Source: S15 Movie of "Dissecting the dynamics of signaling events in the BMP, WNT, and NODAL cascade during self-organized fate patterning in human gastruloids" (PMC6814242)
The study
The authors grow human embryonic stem cells on circular micropatterns, treat them with BMP4 so that the colony forms different cell types, and measure signalling over space and time, with and without pathway inhibitors.

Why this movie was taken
It is the control, without inhibitor, for experiments in which IWP2, a blocker of WNT secretion, was added at different times. One colony (700 µm diameter) of ESI017 cells with GFP inserted at the endogenous β-catenin locus, treated with 50 ng/ml BMP4. Grey level is GFP-β-catenin. Because β-catenin also sits at cell-cell junctions, pixels classified as membrane were masked out (black), and the remaining nonmembrane signal is used as the measure of WNT signalling. Spinning disk confocal, 20X, 5 z-slices; the methods give one time point every 30 min, 3–47 h after BMP4, the caption 2–46 h. The 105 frames do not fit 30 min exactly, so the time per frame is unsure. No clock or scale bar is visible in the two frames seen.

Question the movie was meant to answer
How does nonmembrane β-catenin change over time and across the colony when WNT secretion is not blocked?

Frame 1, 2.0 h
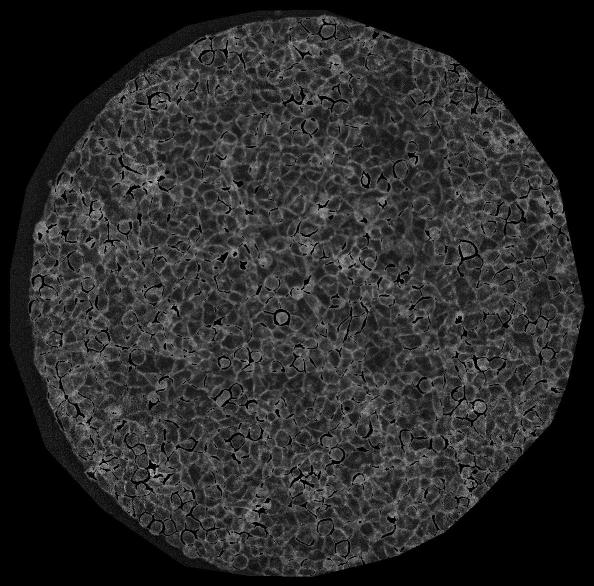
This colony is a disc of human pluripotent stem cells packed into an epithelial sheet, in which β-catenin has two jobs. One pool binds cadherins and holds neighbours together; the other, in cytoplasm and nucleus, is normally phosphorylated by the destruction complex (APC, Axin, GSK3, CK1) and degraded. WNT ligand disables that complex, so β-catenin accumulates and drives TCF/LEF targets such as the mesendoderm gene *Brachyury*. In earlier work on such colonies, BMP4 signalling becomes confined to the edge by receptor placement and secreted inhibitors such as NOGGIN, and induces WNT, which in turn induces NODAL. Here WNT secretion is left intact, so the movie asks when and where free β-catenin rises.

Two hours after BMP4, the WNT response has not visibly begun. Cell interiors are uniformly dim from centre to rim, with no ring or gradient, as expected if degradation still dominates and the cells have had little time to make WNT. Scattered brighter patches look local, probably where cells crowd or overlap. Junctional β-catenin still outlines most cells because the mask removes only some membranes, so the dim interiors are the better readout. The continuous network of contacts shows an intact epithelium; the isolated round cells are probably dividing or dying.

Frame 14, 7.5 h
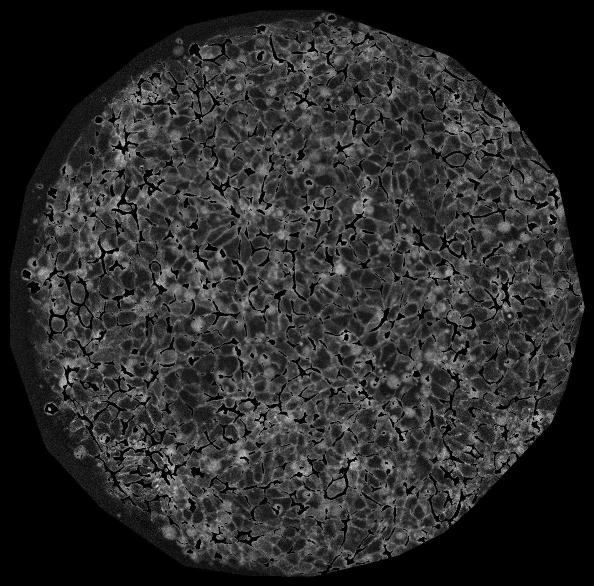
The WNT response still has no clear pattern at 7.5 h. Many cell interiors remain dim from centre to rim, and the brighter patches, strongest toward one margin, are irregular and lie over crowded cells rather than forming a ring. The destruction complex is therefore probably still clearing most free β-catenin. A delay fits an indirect cascade: BMP-activated SMADs must first induce WNT genes, and the ligand must then be secreted and build up.

What has changed is the epithelium. The mask now removes thicker, more connected stretches of membrane, which suggests stronger or more compact junctional β-catenin, though changes in cell height or focus could do the same. Many cells look broader or more elongated, so the sheet is rearranging. Rounded, blurred cells have become more numerous over it from about 4.5 h, and a few lie loose just outside one margin, where the sheet has drawn in slightly. These are probably shed or dying cells, so their brightness should not be read as WNT activation.

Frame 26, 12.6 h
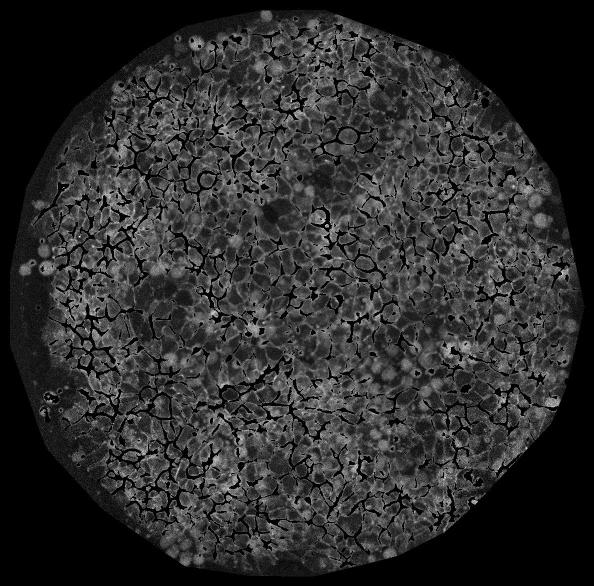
The colony is becoming uneven, and the first free β-catenin may be accumulating, but there is still no continuous ring that would mark a clear WNT response. Near one margin, many cell interiors look modestly brighter from about 10 h, while the broader cells just inward stay dim and form a distinct dark patch from about 10.9 h. Early edge-derived WNT could produce this contrast by slowing β-catenin degradation. But that margin was already bright and crowded, other dim patches lie elsewhere, and taller or denser cells would also raise the signal, so I would treat WNT as only one possibility.

Junctional β-catenin still links the cells, with more connected stretches masked near the crowded margin, so the sheet remains epithelial where cells are brightest. Rounded, blurred cells gather around the rim and in a cluster over the interior. Such groups persist for hours, much longer than a typical mitosis, which strengthens the view that most are shed or dying.

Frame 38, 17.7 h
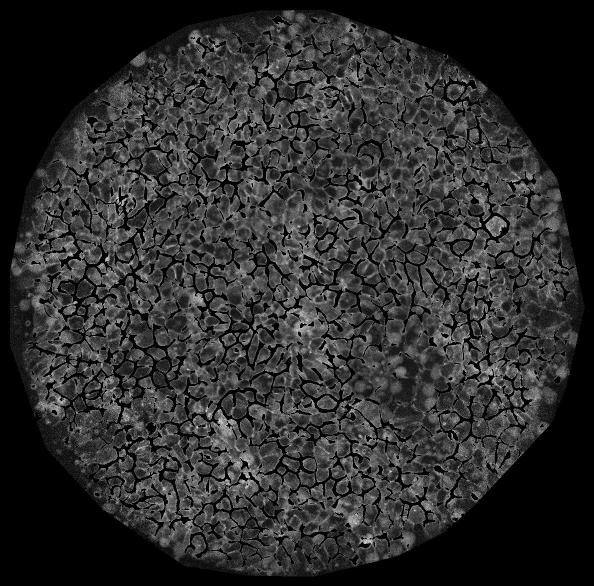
The epithelium spreads and evens out rather than switching on a patterned WNT response. The sheet re-covers most of the margin it had left bare, narrowing the gap from about 14 h and largely closing it by 17 h, while the opposite edge stays occupied, so this is spreading rather than drift of the whole colony. Cell division and relief of crowding probably both contribute.

As the sheet spreads, the bright, crowded band along that margin loses its contrast, and the dark patch just inside it fills with compact polygonal cells by about 16–17 h. An edge-derived WNT signal should persist or strengthen, so the contrast I tentatively linked to early WNT at 12.6 h now looks more like cell density and height.

Masked junctions form a more even network across the colony, consistent with tighter cadherin–β-catenin contacts. Interiors are similar from centre to rim, with only scattered bright clumps, so any rise in free β-catenin remains too small or diffuse to recognise. The cluster of rounded cells persists over the interior.

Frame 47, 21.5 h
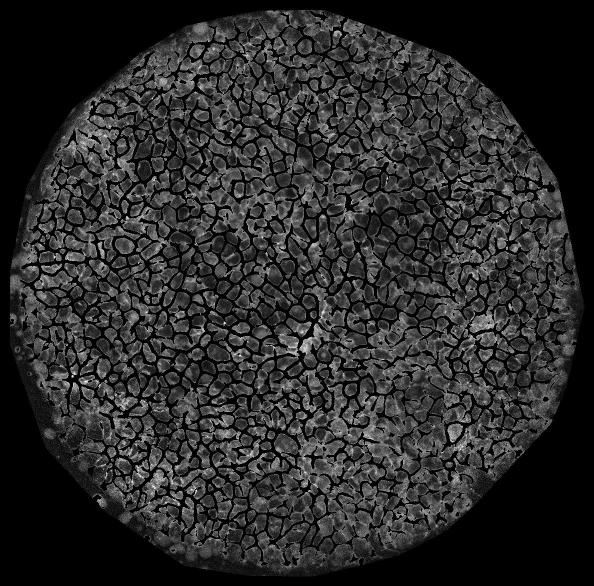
The epithelium consolidates its junctions while the WNT response remains, at most, marginal. The share of the colony masked as membrane grows from about 11% at 17.7 h to 19% at 21.5 h, and most cells become compact polygons. The abrupt part of that change, at 19.8 h, comes at the same moment in sister colonies and is therefore probably a focus change. The steady growth before and after it fits more cadherin-bound β-catenin at tighter or taller contacts.

The rounded cells over the interior thin out and are gone by about 20 h, and polygonal cells now occupy the dark patch beneath them. The sheet has probably closed over that spot as the loose cells detached or were cleared; some remain around the rim.

At 21.5 h, cells in several interior patches look dimmer than many nearer the margin. That is the direction expected if edge-derived WNT is starting to stabilise β-catenin, but the contrast is weak, patchy and recent, so it could still reflect cell height. The small bright focus near the centre, where junctions converge, persists throughout; it is more likely local crowding or constriction than signalling.

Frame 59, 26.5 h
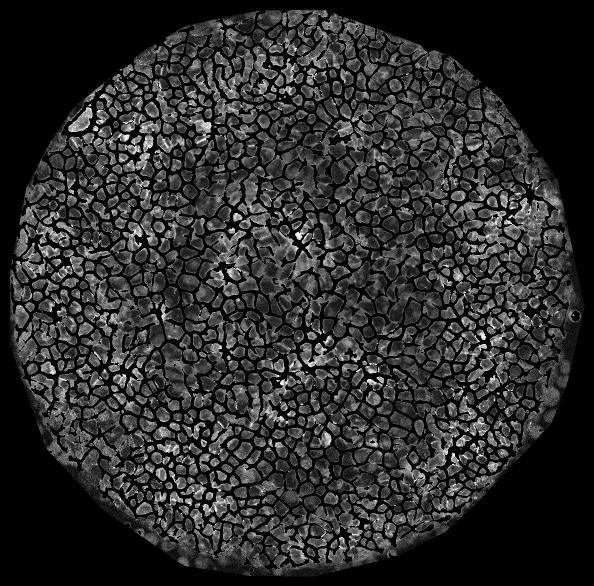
The first broad contrast compatible with a WNT response is emerging: cells in a zone about 50-100 µm from the edge gain nonmembrane β-catenin while those 150 µm or more inside barely change. The gain begins at about 23-24 h and is strongest on both flanks, the upper edge and the upper-left shoulder, with the lower margin and upper right lagging. This makes the marginal difference of 21.5 h more credible. Edge-derived WNT would do this by inhibiting the destruction complex. The zone's cells are somewhat smaller than interior ones, but cells of similar size are also brighter in the zone than inside it, so packing alone is an unlikely cause; cell height or residual junctional signal could still contribute.

Across the sheet, junctions repeatedly converge into star-like foci ringed by bright cells. They are more numerous than before, and individual ones fade or shift within an hour or two, so my earlier description of one persistent central focus was too narrow. Local constriction, rosette formation or cell extrusion would fit, as the sheet remains epithelial; sustained WNT activation is less likely there because the foci are so brief.

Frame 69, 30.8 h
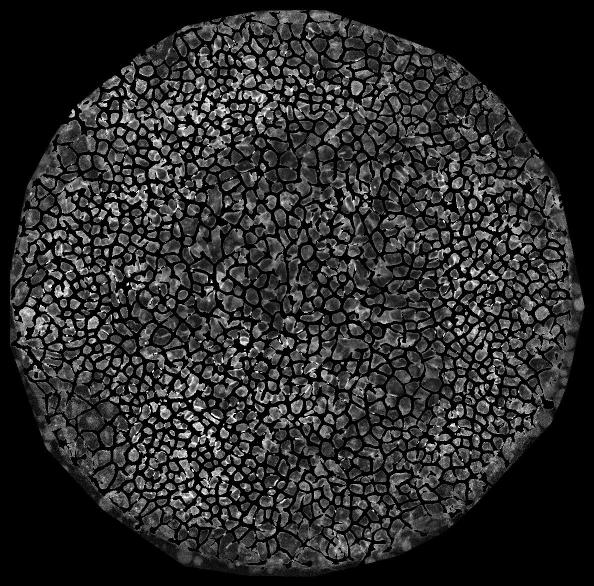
Cells with raised nonmembrane β-catenin now form a more coherent, though still uneven, outer band, and its inner side has begun to advance toward the centre. Averaged around the colony, the band's peak lies about 100 µm from the edge at 30.8 h, against about 80 µm at 27 h, and its inner boundary has moved in by a few tens of µm. The advance is clearest on the lower-left and upper-left sectors and the right flank, while much of the centre stays dimmer. WNT spreading, or being relayed between cells, would stabilise β-catenin in this inward order.

Meanwhile many outermost cells become broad and dim, notably at lower left and upper right, and the rim loses signal, so the response no longer includes the edge itself. Probably these cells, closest to the sustained BMP response, are taking a different, flatter fate. Bright cells are generally the small, packed ones, where residual membrane signal weighs more, so density remains a partial confound.

The interior star-like foci largely relax within an hour, supporting transient contraction. One large bright cell at the margin shrinks by 27.8 h and is gone by 28.7 h, probably extruded or dying.

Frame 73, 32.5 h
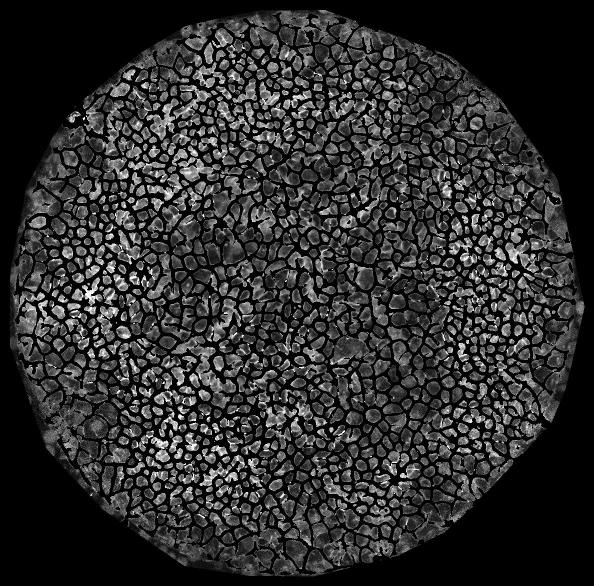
Cells in the outer half keep accumulating nonmembrane β-catenin, and the band now resembles a broken ring around a dimmer centre. The gain is largest 100-150 µm from the edge and continues, more weakly, to about 200 µm, so the inner boundary is advancing, most clearly on the left flank and upper-left shoulder. The response therefore strengthens and spreads at once, as expected if newly exposed cells are losing destruction-complex activity while those behind them stay switched on. The upper-right sector and lower margin lag. The sharp contrast at 32.0 h is not part of this: the whole colony, and sister colonies with it, brighten for that one time point.

Many outermost cells stay broad and dim. Broad interior cells beside the left flank are also still dim, so the front is uneven. Bright cells are still generally the compact ones, so cell height or residual junctional signal may exaggerate the difference.

New star-like foci appear within the left flank and at lower right by 32.5 h, probably local contraction or extrusion. Bright fragments at the upper-left rim are more likely a dying cell than WNT signalling.

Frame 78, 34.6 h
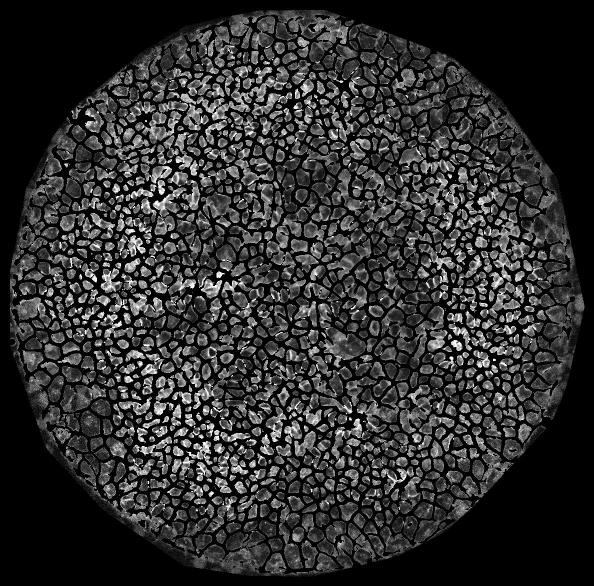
The WNT-like response keeps strengthening and moves inward as an off-edge belt. From 32.5 to 34.6 h nonmembrane β-catenin rises in every sector of the zone 150-220 µm from the edge, and the belt's peak shifts from about 110 to 130 µm. Since about 29 h its inner boundary has advanced at roughly 15 µm per hour, about one cell diameter, which suits a signal relayed or diffusing from cell to cell and inactivating the destruction complex as it arrives. Cells of similar apparent size are brighter than at 26.5 h, so compaction does not explain all of the rise.

On the left flank, the brightest cells lie further inward than at 32.5 h, while cells nearer the edge look broader and dimmer. Edge cells may be losing WNT responsiveness as they flatten, but cell movement or spreading could do the same. Just inside that flank, part of the dim patch fills with smaller, moderately bright cells from about 33.7 h, a local part of the same advance.

The left-flank focus disperses, while cells further inward draw into elongated bright clusters around 33.3–33.7 h that relax by 34.2 h. Another appears by 34.6 h. Such brief turnover again favours contraction or extrusion over WNT activation.

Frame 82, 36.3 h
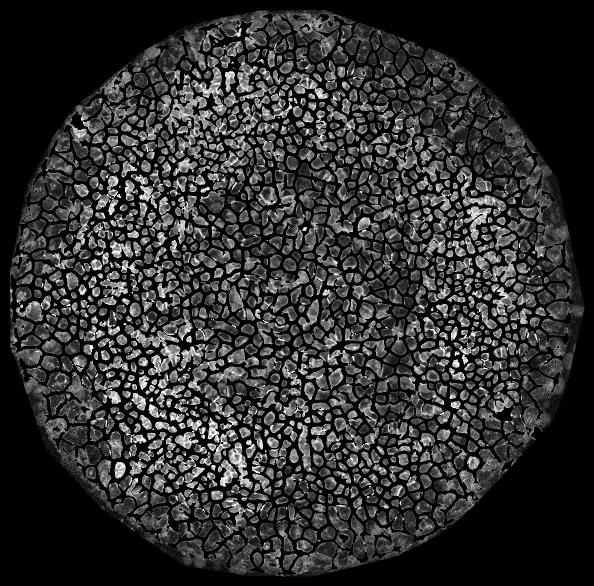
The WNT-like response is driven further inward while the belt behind it brightens. Between 34.6 and 36.3 h nonmembrane β-catenin rises all around the colony at 150-220 µm from the edge and begins to rise near the middle, although the centre remains dimmer than the belt. The belt itself is strongest in the lower-left sector, with both flanks and the upper-left shoulder close behind. Cells are thus still joining the response in inward order, consistent with WNT reaching them in turn and inhibiting the destruction complex.

On the left flank, bright cells again lie nearer the edge from about 35.4 h, but cells further in also keep gaining signal, so the flank broadens rather than retreats. The outermost cells remain broad and dim, especially at upper right and along the lower margin, so the response still lies inside the rim.

Just right of centre, a broad cell visible at 34.6–35.0 h is no longer distinct at 35.4 h. Neighbours converge there into a star-like focus by 35.8 h that relaxes by 36.3 h. Extrusion of that cell would fit, but contraction without cell loss could look similar.

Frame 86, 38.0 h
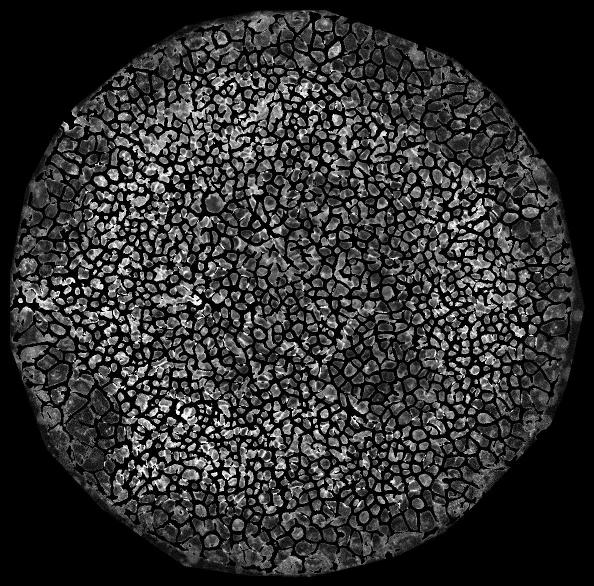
Cells in the outer half still hold raised nonmembrane β-catenin, and their zone is now more sharply set off from the rim. The belt is clearest around 36.7-37.1 h, when it runs along both flanks and across the upper shoulder as a near-continuous belt, consistent with sustained WNT inhibition of the destruction complex. By 38.0 h the contrast with the interior softens mainly above centre and on the right, where inner cells gain signal, while the lower-left sector eases from its peak. The advance has thus become uneven: averaged around the colony, the interior gains little over these two hours. A dim patch remains below and right of centre.

The outermost cells diverge further, and the outer side of the belt begins to dim. At lower left, a group becomes broad and dim from about 37.1 h, abutting packed, brighter neighbours at an abrupt boundary; a dim rim also stands out more along the top. Flattening into a different, extraembryonic-like fate would fit, though thinner cells alone would look dimmer.

At the left edge, bright cells crowd together by 38.0 h, probably local contraction or extrusion rather than WNT activation.

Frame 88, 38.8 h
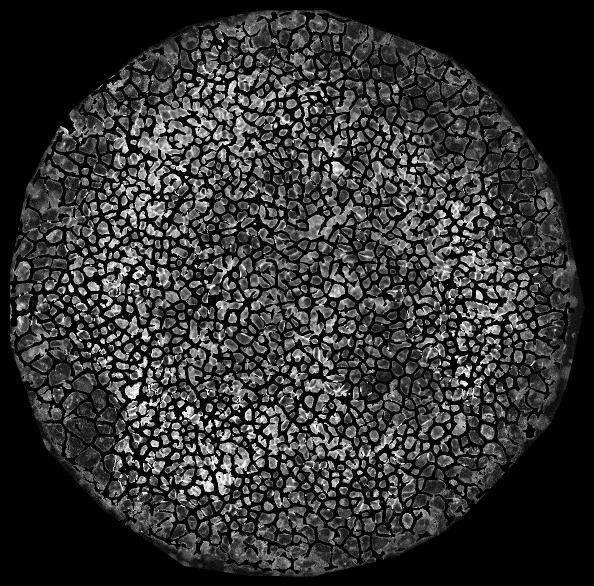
Cells in the outer half hold their raised nonmembrane β-catenin, and cells further in resume their gain, as expected if WNT continues to inhibit the destruction complex and reaches more of the interior. From 38.0 to 38.8 h the rise is small but occurs nearly all round the colony, including close to the centre. The belt remains strongest on the upper-left shoulder, in the lower-left sector and on the two flanks, inside a dim rim, and the dim patch right of centre persists.

The broad, dim cells at lower left and upper right keep their abrupt borders with packed neighbours, so this divergence is lasting rather than flicker.

The crowded bright cells at the left edge disperse by 38.4 h, leaving an ordinary junctional mesh, which favours transient contraction over WNT activation. Beside the lower-left dim group, a cell looks large and rounded at 38.4 h, and a compact, very bright cell lies there by 38.8 h. If it is the same cell, it may be dividing or being extruded.

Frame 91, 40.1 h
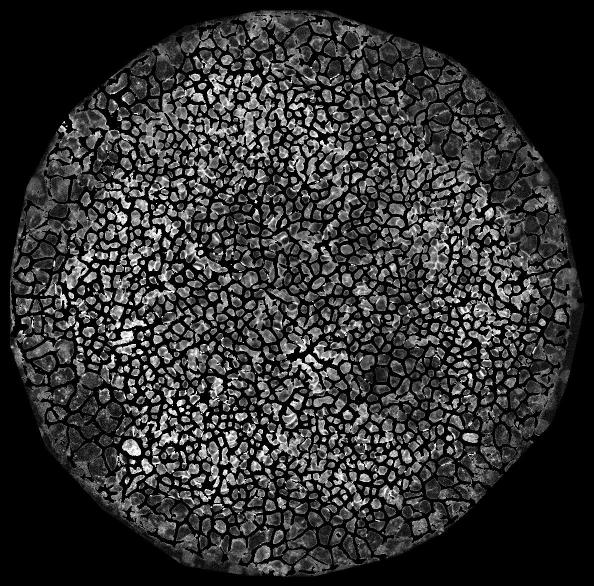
Cells in the outer half keep their raised nonmembrane β-catenin, so WNT is probably still restraining the destruction complex, but the belt no longer strengthens overall. The left flank brightens to 39.7 h and eases by 40.1 h, while the upper-left shoulder declines from its high at 38.8 h; this is flicker within a lasting belt. Inward gain is now slow and mostly confined to cells above centre. The dim patch right of centre persists.

The clearer trend is at the rim, where broad, dim cells now form a more continuous border, including the upper-left shoulder and lower margin. This fits progressive flattening of edge cells into a different fate, although thinner cells would look dimmer even at the same β-catenin concentration.

Below centre, cells draw abruptly into a star-like focus by 40.1 h that was absent at 39.7 h, again suggesting local contraction or extrusion. The very bright cell at lower left is gone by 39.2 h. Another large, rounded bright cell appears further down that border by 40.1 h, possibly in mitosis or being extruded.

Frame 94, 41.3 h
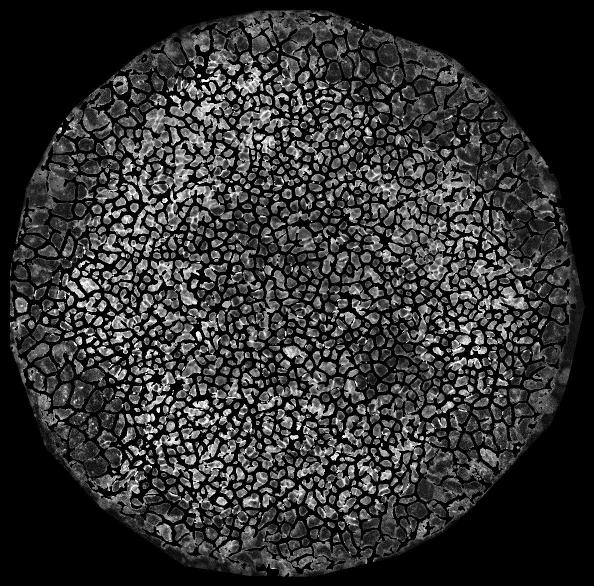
Cells in the outer half keep raised nonmembrane β-catenin, consistent with continued WNT restraint of the destruction complex. The belt does not strengthen overall, but cells between it and the centre gain a little, so the interior is slowly catching up. The upper shoulder and left flank stay bright through 40.5-40.9 h, then the left flank eases by 41.3 h, while the right flank holds. Just inside the left flank, small, moderately bright cells blur the inner boundary. Compaction could add to the gain there, and the dim patch right of centre remains.

The broad, dim edge cells keep their border with packed neighbours, now also clearer at lower right, which suggests the rim's different state is stable.

The star-like focus below centre is gone by 40.5 h, within one frame, leaving ordinary junctions and supporting brief contraction or extrusion. The large, bright cell at lower left is also no longer distinct by 40.5 h; division or extrusion would both fit, but I see no daughter pair.

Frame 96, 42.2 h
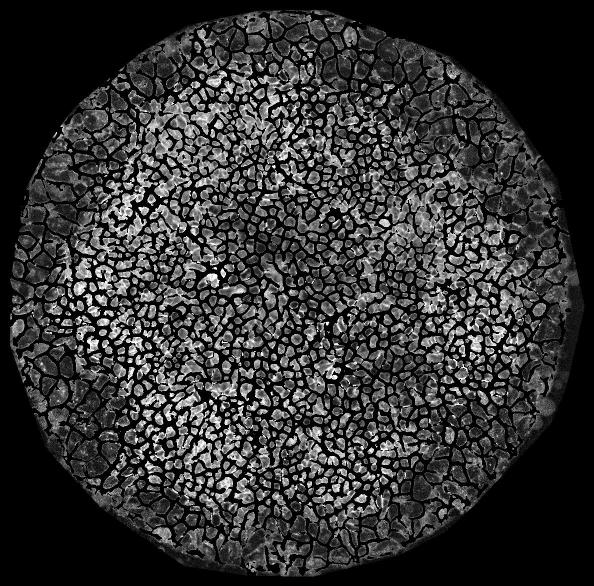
Cells between the belt and the centre gain nonmembrane β-catenin, so the response spreads a little further inward while WNT probably still restrains the destruction complex in the belt. From 41.3 to 42.2 h the rise occurs over most of the interior, and the belt's peak lies slightly deeper, near 130 µm from the edge. The left flank, which had eased at 41.3 h, is bright again by 42.2 h, so that easing was fluctuation within a lasting response.

The dim patch right of centre also loses contrast by 42.2 h, though cells near the middle stay dimmer than the belt. There, a new cluster of bright, crowded cells lies beside the patch, so local compaction is as likely as signalling, and one frame cannot settle it.

Left of centre, a few cells are compact and bright by 41.8 h, and one is larger and brighter at 42.2 h among drawn-in junctions. Extrusion or contraction is more likely than WNT activation in so few cells.

The broad, dim edge cells keep their sharp border with the packed belt, as expected of a stable, separate state.

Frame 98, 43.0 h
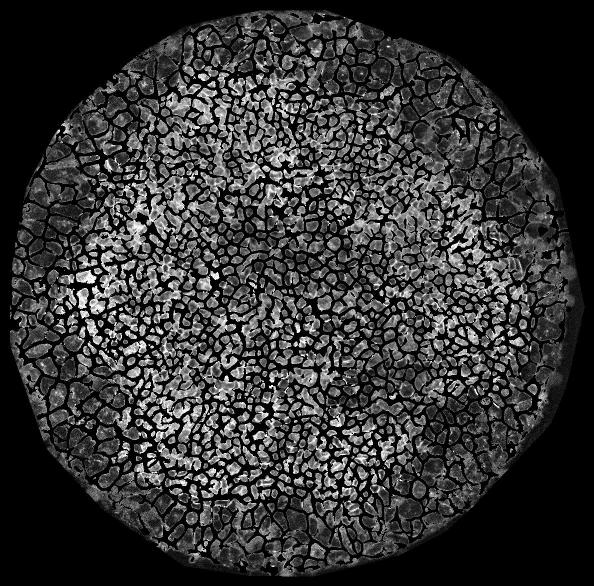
Cells in the outer half still hold raised nonmembrane β-catenin, consistent with continued WNT restraint of the destruction complex, and I see no clear inward advance. The left flank, right flank and lower-left sector stay bright. Cells below and right of centre are again distinctly dim at 42.6-43.0 h, so the loss of contrast I noted there at 42.2 h was not lasting spread of signalling. The cells nearest the middle also remain relatively dim.

The bright cluster beside that patch draws into a star-like focus at 42.6 h and relaxes by 43.0 h, which favours local contraction. Left of centre, the large bright cell gives way to smaller bright profiles among drawn-in junctions at 42.6 h, with a small bright remnant at 43.0 h; extrusion is probable. Another focus forms on the left flank at 42.6 h and opens into a few bright cells.

Broad, dim edge cells keep their abrupt border with the packed belt, most clearly along the lower margin and at lower right.

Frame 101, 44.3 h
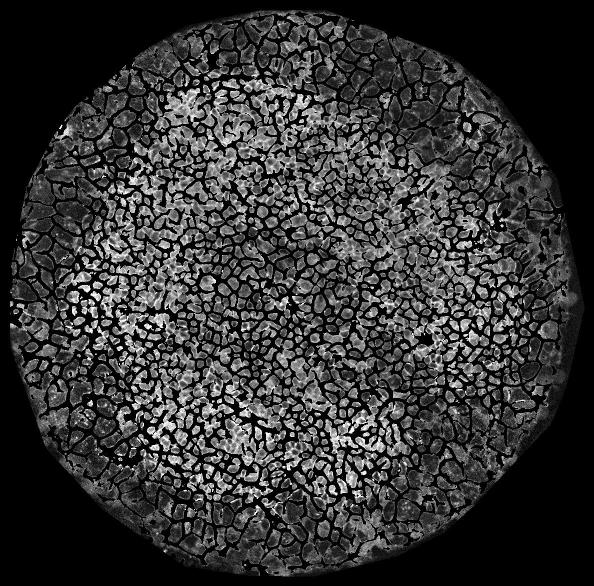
Cells in the outer half keep their raised nonmembrane β-catenin, consistent with continued WNT restraint of the destruction complex, but their zone is shifting inward from its outer side. The outer belt, up to about 150 µm from the edge, dims between 43.0 and 44.3 h while cells further in hold their level, so the brightest ring now lies nearer 150 µm. Lower right, cells deep to the dim rim gain signal. The left flank eases by 44.3 h while the upper-left shoulder and lower sector stay bright, and the contrast between the middle and the flanks is softer.

The sharpest contrast is now with the rim. Broad, dim cells line most of the edge and reach deeper than before, especially at upper right and lower right, and thickly masked junctions trace part of the upper border with the packed cells. Such junctions could reflect stronger adhesion or tension between two cell states, but crowding at the border would look similar.

Several star-like foci appear at 43.9 h, including at the lower-left and lower borders; the lower-left one largely relaxes by 44.3 h, when another appears right of centre. The bright remnant left of centre is gone by 43.5 h, which supports the earlier suggestion of extrusion.

